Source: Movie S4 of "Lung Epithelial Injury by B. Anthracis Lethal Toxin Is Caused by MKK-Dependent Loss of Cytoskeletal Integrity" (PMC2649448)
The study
The authors expose cultured human lung epithelial cells to Bacillus anthracis lethal toxin (LT: protective antigen plus lethal factor, a protease that cleaves most MAP kinase kinases, MKKs) and test its effects on barrier function, cytoskeleton and migration, and whether MKK/MAPK signalling is involved.

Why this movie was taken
It belongs to a set comparing untreated, LT-treated and MKK/MAPK inhibitor-treated cells; this is the LT-treated one. Normal human bronchial epithelial (NHBE) cells on collagen-coated cover slips were starved for 3 h, treated with 1 µg/ml of each toxin component for 48 h, washed, and given medium with growth factors, uniformly and without a gradient, just before filming. Single panel, transmitted light (described as bright field), 20× objective, no fluorescent marker. One frame every 30 s for 40 min; the number at top right runs from 00 to 40, consistent with minutes. Scale bar 20 µm.

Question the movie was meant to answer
How do the shape, cell edge and position of an LT-treated cell behave over time after growth factor stimulation?

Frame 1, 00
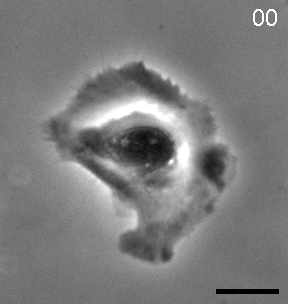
A single human bronchial epithelial cell sits on collagen, 48 h after lethal toxin exposure and just after growth factors were restored. Normally, receptors such as EGFR drive Rac and Arp2/3 to polymerize branched actin that pushes out a lamellipodium. New adhesions grip the collagen, and myosin II pulls the cell body forward as rear adhesions release. MKKs feed ERK, p38 and JNK, which in other cells help tune protrusion, adhesion turnover and contractility. Protective antigen delivers lethal factor to the cytosol, where it cleaves most MKKs, so this movie asks which of these steps survive.

The cell is alive-looking and well spread, about 60 µm across, with a thick, vesicle-dotted body around the nucleus and a thin lamella around much of it. It has no single front: the lamella fans along one broad side, and a separate lobe extends from the opposite end. Dense patches at the margin are probably ruffles or thickened, folded edge. Fine teeth on the broad margin could be short actin spikes or points where adhesions hold a retracting edge. The straight, slightly concave side between the pointed corner and the lobe suggests a contractile actin bundle under tension. One frame cannot show whether any edge is advancing, or whether this shape is due to toxin.

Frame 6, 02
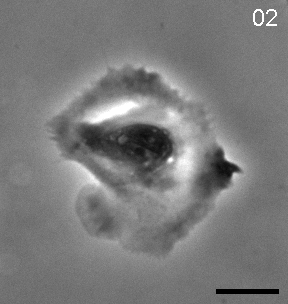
The toxin-treated cell can still build a protrusion quickly. A thin, rounded lamellipodium pushes out of the notch between the straight side and the end lobe, advancing roughly 10 µm in about two minutes and filling the notch. This pace and smooth fan shape fit a local burst of Rac–Arp2/3 actin assembly. It had begun as a faint veil at clock 00, so growth factors need not have set its site. The dense patch now behind its edge is probably a ruffle folding back, perhaps because adhesion is weak.

Elsewhere the cell loses ground. The thin veil ahead of the dense flank patch collapses into a spike, probably ruffled membrane pulled around a remaining attachment. The broad margin draws back slightly while staying toothed, favouring adhesion points on a retracting edge. The nucleus barely moves, so protrusion is not yet translocation. The straight side's dense band fades, weakening the case for a stable contractile bundle there.

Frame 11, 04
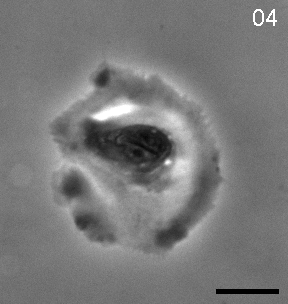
The toxin-treated cell moves its protrusion sideways along the margin instead of extending one front. The notch lamellipodium first develops radial ribs, probably actin microspikes or folds. Its older part then stalls and thickens into a dense patch, probably a ruffle, while its flank nearest the pointed corner sends out a new thin-edged lobe, about 7 µm beyond the earlier edge. That sequence fits actin assembly spreading laterally as Rac–Arp2/3 activity shifts, with older lamella folding back where adhesion is poor.

On the opposite flank, the spike is drawn in by about 6 µm, mostly within the first minute, leaving a smoother edge. This fits release of its remaining attachment followed by recoil or myosin pulling. Dense ruffles build farther along that flank, and late in the interval a small new one forms at the end of the broad margin.

Protrusion sites therefore compete around a rounder outline, with no dominant front, and the nucleus stays put. Whether toxin causes this needs the untreated cells.

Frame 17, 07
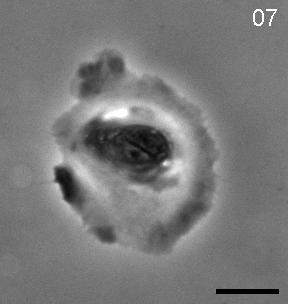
The toxin-treated cell moves its strongest protrusion again, this time to the small ruffle at the end of the broad margin. That ruffle grows steadily into a multi-lobed fan extending roughly 4–7 µm farther, with dense patches behind a thin veil. Patchy actin assembly that lifts and folds as it extends would explain this, so the cell still has local Rac–Arp2/3 activity.

The lobe that had spread below the pointed corner meanwhile fails to hold. Its thin edge disappears and its dense patch compacts against the margin, leaving a fine fibre outside the cell. The fibre is probably a retraction fibre still stuck to collagen, supporting folding back with incomplete adhesion release. The opposite flank also draws in slightly as its dense ruffle spreads out and shifts along it.

A pale oval gradually appears beside the nucleus. It could be a vacuole or macropinosome, or simply a local change in thickness. The nucleus scarcely moves, so protrusion is still not becoming translocation.

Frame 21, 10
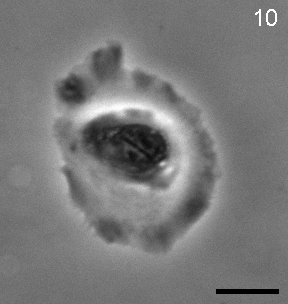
The toxin-treated cell keeps building its newest protrusion, but the fan splits into two sites instead of consolidating into one front. It first becomes ribbed, then one part extends about 2 µm outward while the other slides sideways, carrying the edge roughly 5 µm toward the former notch. The sideways part ends as a compact, ring-like dense patch, probably a ruffle curling on itself; a macropinocytic cup is possible, but no uptake is visible. Small ruffles also appear on the adjacent broad margin, so actin assembly is still spreading along the edge.

The ruffle below the pointed corner steadily thins and its corner draws in 2–3 µm as the outer fibre disappears, consistent with ruffle collapse and release of that last attachment.

The thick cell body spreads into the bright gap beside it, probably as cytoplasm redistributes. The pale area there now joins this shoulder, favouring local thickness over a vacuole. The nucleus creeps less than 1 µm toward the pointed corner, but this adds to a slow drift of about 2 µm since clock 00. The body therefore shifts only gradually beneath a fast-changing edge.

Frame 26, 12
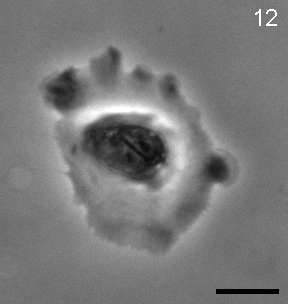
The toxin-treated cell opens another protrusion on the side of the nucleus away from the sideways fan, so protrusive activity is still scattered around the margin. A small dark point forms there, compacts into a knob within about half a minute, then sends out a smooth, rounded veil reaching about 6–7 µm past the old edge. A local actin-driven ruffle with a thin lamellipodium probably explains this, though the round outline leaves a pressure-driven bleb possible.

The ring-like ruffle at the other end opens into irregular folds and pushes out about 4 µm, which argues against a closing macropinocytic cup. Its sister lobe narrows and draws back 1–2 µm, while the nearby small ruffles stand out as separate knobs. The dense ruffles around the opposite end fade without a comparable advance, probably flattening or disassembling.

The cell body's shoulder becomes more even. The nucleus creeps another 0.5 µm toward the pointed corner, keeping the direction it has held since clock 00 although the two strong protrusions lie on opposite sides. At about 0.2 µm/min this drift is far slower than the edge, so protrusion still moves the body very little.

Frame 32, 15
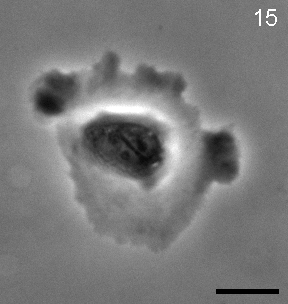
The toxin-treated cell turns its newest protrusion into a broad ruffle that spreads along the edge more than it advances. Within about a minute, dense material fills the rounded veil nearly to its rim. The ruffle then widens about 7 µm toward the broad margin and becomes ribbed, while its outer limit barely moves. Progressive, folded growth favours branched-actin assembly and weakens the bleb explanation. Membrane that lifts or folds instead of gripping collagen would explain this poor advance, though adhesions are not visible.

The sideways fan does much the same: its dense part shifts around the margin, the edge gains only 3–4 µm, and it separates into two lobes. The small ruffles between the two active sites merge into a band, while the neighbouring narrow lobe draws back slightly. At the end opposite the fan, the lamella keeps thinning, and its flank below the new ruffle withdraws 2–3 µm.

The nucleus creeps about 0.8 µm away from that withdrawing flank, toward the fan's side, making roughly 3 µm since clock 00. Slow retraction of the far flank may let the body shift, but no single front leads it.

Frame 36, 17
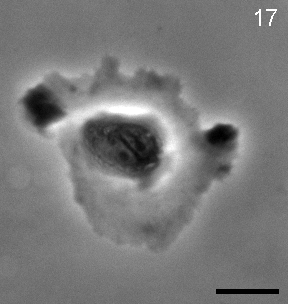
The toxin-treated cell concentrates its protrusive activity into two compact, thick ruffles at opposite ends of the broad margin, while the edge between them quiets. The sideways fan steadily becomes one dense, sharp-sided fold. It pushes out about 4 µm and slides a similar distance toward the former notch, mostly within the first 1–1.5 minutes. Its older lobe thins but keeps most of its outer edge, leaving flat lamella with one small knob. This fits actin assembly moving sideways as the older ruffle disassembles or settles, so some new lamella is retained and adhesion there is probably not wholly lost.

On the other side of the nucleus, the broad ruffle thins at one end and thickens into a dark knob at the end nearer the broad margin, gaining at most 2 µm; folding or contraction could both compact it. The small ruffles between fade and draw back 1–2 µm. The nucleus moves only about 0.5 µm, still toward the larger fold's side, so any net pull on the body is weak compared with the edge activity.

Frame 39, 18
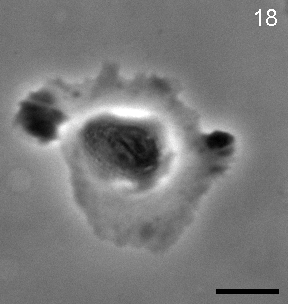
The toxin-treated cell keeps its larger ruffle travelling sideways around the margin, building at the front and thinning behind. Over about 1.5 minutes, dense material fills the thin veil on the ruffle's side nearest the former notch and carries that end about 4 µm along, while the outer edge gains only 1–2 µm. Its trailing part steadily pales and separates into bands. This supports actin assembly shifting laterally while older folds flatten or disassemble, though myosin could also be dragging the folds along.

The opposite ruffle loses ground: its dark knob shrinks and draws in about 1 µm as thin ridges appear beside it, more like a collapsing or refolding ruffle than an advancing front. Between the two ruffles, the broad margin's tallest projection withdraws about 2 µm, probably through retraction with little new assembly.

The cell body's border facing the wide lamella becomes less even, perhaps from a local thickness change, but the nucleus stays put. Sideways ruffle travel still does not become translocation.

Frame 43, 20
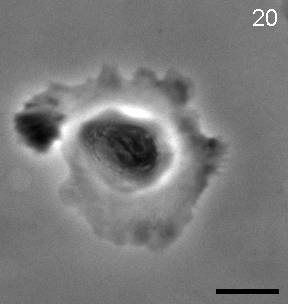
The toxin-treated cell redistributes its protrusive activity again, starting new sites as one of its two main ruffles collapses. The knob-like ruffle steadily shrinks and draws in about 2 µm, leaving fine parallel fibres at its rim. These are probably retraction fibres still held to collagen, supporting retraction against local attachments, though microspikes remain possible. Between this site and the broad margin, separate lobes build over the last 1–1.5 minutes, the largest gaining about 3 µm and thickening.

The opposite ruffle keeps travelling: its leading end advances about 3 µm toward the former notch while its rear splits into pale bands. Beyond it, a thin rounded veil bulges 4–5 µm from the flank, almost entirely within the last half minute. A local actin burst is likely, but that speed and smooth outline also allow a bleb.

The wide lamella gains dense patches without advancing. The body's border smooths again, favouring a reversible thickness change. The nucleus creeps about 0.5 µm toward the travelling ruffle's side, now over 4 µm from its start, so the body does shift, but at a pace far below that of the edge.

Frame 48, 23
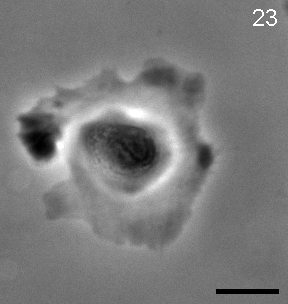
The toxin-treated cell turns its newest flank veil into a real protrusion. The veil lengthens steadily over the whole interval, by about 5 µm, and becomes a darker, square-ended lobe. Sustained growth without rounding up favours branched-actin assembly and weakens the earlier bleb explanation. The lobes at the opposite end of the broad margin also build, merging for about a minute and pushing out 3–4 µm before dividing into two thick ruffles.

Between these advances, the fibre-fringed ruffle compacts into one dense knob and draws in 2–3 µm as most of its fibres disappear. This supports retraction fibres letting go of collagen, followed by contraction or folding of the freed edge. The travelling ruffle creeps another 2–3 µm toward the former notch while its outer side pulls in 1–2 µm and its rear pales further, so it moves sideways, not outward.

The nucleus adds only about 0.3 µm to its drift, which now stands near 5 µm. Forward creep is slowing as the travelling ruffle stops extending outward, so that side probably no longer offers the body much pull.

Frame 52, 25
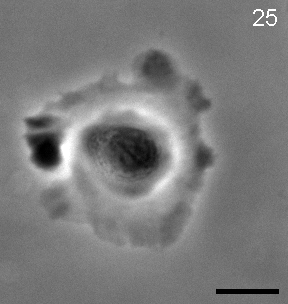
The toxin-treated cell now puts most of its outward growth into one of the paired ruffles at the end of the broad margin. That ruffle narrows into a rounded, thin-rimmed lobe and pushes out about 3 µm at a steady pace. Blebs usually inflate within about half a minute, so local actin assembly is the likelier driver. Its partner becomes angular and gains 1–2 µm, mainly on the side toward the compact knob, which pales and spreads without advancing.

The flank lobe stops lengthening. Its interior thins while dense patches remain, so its earlier growth has probably given way to folding and partial disassembly.

The travelling ruffle creeps about 2 µm farther toward the former notch, but a pale gap cuts off its trailing band and its outer side draws in 1–2 µm. Together with slight withdrawal of the broad margin, this suggests tension and disassembly outpacing growth there. The nucleus stays near its place: gain on one side is spent as loss on another.

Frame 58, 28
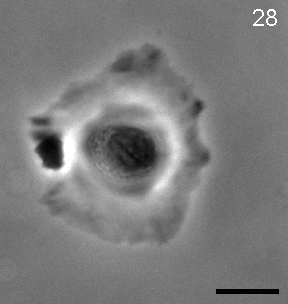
The toxin-treated cell makes its rounded lobe part of a wider stretch of lamella. The lobe's dense material compacts and shifts to the tip within about a minute, the edge peaks about 2 µm farther out, and that material then fades. Meanwhile the pale gap beside it fills steadily, and over the last minute a new dense ruffle builds on the broad-margin side. Lateral spread of actin assembly probably joins the lobe to the neighbouring margin, turning an isolated projection into sheet-like lamella.

The travelling ruffle stops advancing toward the former notch and shrinks, its outer side drawing in 2–3 µm. The angular partner also shrinks to a small dense knob about 2 µm farther in, leaving concave edge between it and the other knob. Such curves suggest tension between attached points.

The flank lobe loses its square end and blends into the wide lamella. The body's shoulder spreads slightly toward the growing edge, but the nucleus does not clearly follow.

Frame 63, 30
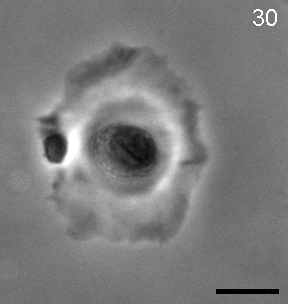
The toxin-treated cell turns the broad margin itself into its main protrusion, in one fast burst. For about the first minute this edge stays straight between the end lobe and the travelling ruffle. Then, within a minute or less, a thin flat veil jumps roughly 5 µm beyond it, and dense material fills the veil afterward. Branched actin assembly spreading from the neighbouring ruffle probably drives this. The speed alone could suit a bleb, but the wide sheet and gradual filling do not.

The travelling ruffle keeps withdrawing, about 3 µm on its outer side, and rounds into a paler-centred knob. That could be a curled fold or an enclosed vacuole.

The angular partner's knob fades into a dense band along the concave edge below it, yet that edge stays concave and does not advance, so tension between attached points probably persists. A thin ridge also sharpens between the lower attached point and the cell body, perhaps a tensed fold. On the opposite flank, the corner draws in about 3 µm while a lobe beside it gains about 4 µm.

The cell still makes broad lamella quickly, yet the nucleus stays put, as growth and loss alternate around the edge.

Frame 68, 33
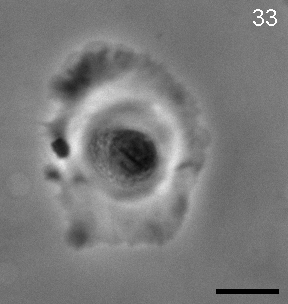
The toxin-treated cell builds up the broad-margin protrusion, which steadily pushes out another 4–5 µm and rounds off, with a thin veil still ahead of it. Dense material gathers in its part nearest the travelling ruffle, mostly over the last 1.5 minutes, so branched actin assembly has probably shifted there while older membrane lifts and folds.

The travelling ruffle's knob steadily shrinks by about half, loses its pale centre and becomes angular, and the neighbouring spike pales and thins. This looks more like a compacting fold than a stable vacuole, though a draining vacuole remains possible. A small new ruffle darkens beside it, toward the former notch.

On the opposite flank, the dense band disperses over about two minutes, and thin lamella then fills the concave edge by about 4 µm, almost all in the last half minute. Renewed protrusion therefore overcomes whatever tension held that curve. The flank lobe's patch compacts into a rounded ruffle, gaining perhaps 2 µm.

The nucleus stays within about 1 µm of its place: the outline becomes rounder, but even the strengthened ruffle does not draw the body along.

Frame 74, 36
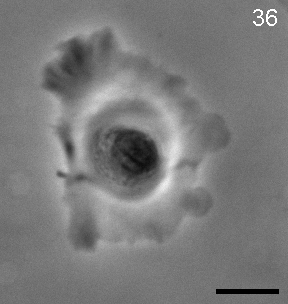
The toxin-treated cell starts protruding on the flank across the nucleus from the travelling ruffle while still building its broad-margin ruffle, so its protrusive sites now oppose each other. One rounded, thin lobe grows steadily over the whole interval by 6–7 µm. A second emerges in about the last 1.5 minutes, gaining a similar distance where a dense patch had been. Sustained growth of the first favours branched-actin assembly; the quicker, smooth second could still be a bleb.

The broad-margin ruffle opens within about a minute into a fan with radial ribs and pushes out 3–5 µm at its two ends. The ribs are probably folds or actin bundles. The edge beside it sinks about 2 µm and becomes scalloped.

The travelling ruffle's knob flattens into a streak as its flank draws in 2–3 µm, favouring a collapsing fold over a vacuole. The small ruffle beside it is drawn into a thin stalk, probably tensed around a lingering attachment.

The nucleus moves no more than about 1 µm, so these opposed protrusions still give no clear translocation.

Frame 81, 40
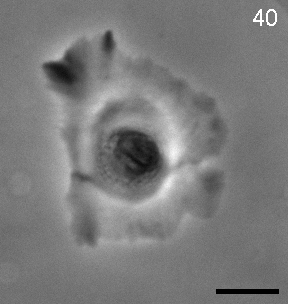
The toxin-treated cell turns its two flank lobes into broader lamella while the ruffle across from them folds up. The first lobe merges with the scalloped margin beside it, which fills out by 4-5 µm. The second keeps growing by 3-4 µm and becomes square-ended with a dense patch, so branched-actin assembly now looks likelier than a bleb.

The broad-margin fan loses its ribs within about a minute. Its material then gathers into a dark wedge and a separate spike, whose tips hold their place while the edge between sinks 2-3 µm. This suggests folding or myosin pulling between lingering attachments. On the former travelling-ruffle side, the streak fades and the stalk shortens by about 5 µm, mostly early, probably as its attachment releases.

The body's border shifts about 2 µm toward the growing flank, but the nucleus moves only about 1 µm. To the end, this cell remodels its edge vigorously without sustained translocation; whether lost MKK signalling explains that needs the untreated and inhibitor-treated cells.

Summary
In a crawling epithelial cell, actin assembly extends the edge, adhesions hold it, and myosin pulls the body forward. MKK–MAPK signals help tune these steps in other cells. This toxin-treated cell keeps its edge active but builds no lasting front. At clock 00–04 a lamellipodium fills the notch, then stalls and thickens. At 07–10 activity moves to the broad margin and splits in two. From about 10 to 25 one thick ruffle moves sideways toward the former notch, thinning behind, while another grows and collapses across the nucleus (12–23). The broad margin spreads again from 25 and jumps forward at 28–30, as the travelling ruffle withdraws. At 33–36 that margin fans out, then two lobes extend on the opposite flank; by 40 the fan has folded while the lobes broaden. Local Rac–Arp2/3 bursts with poor adhesion probably explain these cycles. Beneath this fast edge, the tapered body becomes round and the nucleus creeps about 5 µm toward the former pointed corner by clock 23, then partly returns.

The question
After growth factors, this toxin-treated cell changes shape continually but remains well spread, about 60–70 µm across. Its edge makes broad lamella and thick ruffles, yet the sites shift, oppose one another and often fold back. Its position changes slowly: the nucleus drifts at about 0.2 µm/min, halts, and ends 3–4 µm from its start. The outline's centre shifts about 7 µm toward the broad margin and former pointed corner, as the far flank withdraws about 8 µm by clock 28 before new lobes refill it. Clocks 00, 10, 23, 28 and 40 show this together. The movie answers the descriptive question clearly for one cell, but it has no untreated cell or pre-stimulation period. In the study's companion films, an untreated cell keeps a thin, mostly quiet edge, then withdraws one side from about clock 20, becomes crescent-shaped and carries its nucleus about 9 µm, mostly in the last 10 minutes. A cell given all three MKK/MAPK inhibitors makes scattered, folding ruffles like these, though its body also shifts several µm. These single cells fit a loss of polarity better than a loss of protrusion or of all movement; they do not prove the cause.

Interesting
1. The ruffle travels roughly 25 µm around the margin between clocks 10 and 25, averaging about 1.5 µm/min and going fastest around 15–18. This could be a lateral wave of actin assembly, or folds dragged by myosin. The movement is fairly certain, its cause is not. Imaging labelled actin and a Rac sensor with Arp2/3 or myosin inhibition would separate them.

2. The vesicle-rich cytoplasm stays mainly on the nucleus's side toward the former pointed corner, while protrusions change sides, and the nucleus drifts the same way until clock 23. Internal polarity may therefore persist without controlling the edge. I am moderately sure of the asymmetry, but not of which organelles form it. Centrosome, Golgi and lysosome markers would test this.

3. The nucleus carries a crease, clear from about clock 05, that keeps a similar orientation while the nuclear outline rounds. The nucleus may be folded by low tension and held against rotation. A lamin fold is a tentative reading; a separate round dark body beside the crease looks more like the nucleolus. Lamin and nucleolar labels, plus traction measurements in treated and untreated cells, would help.

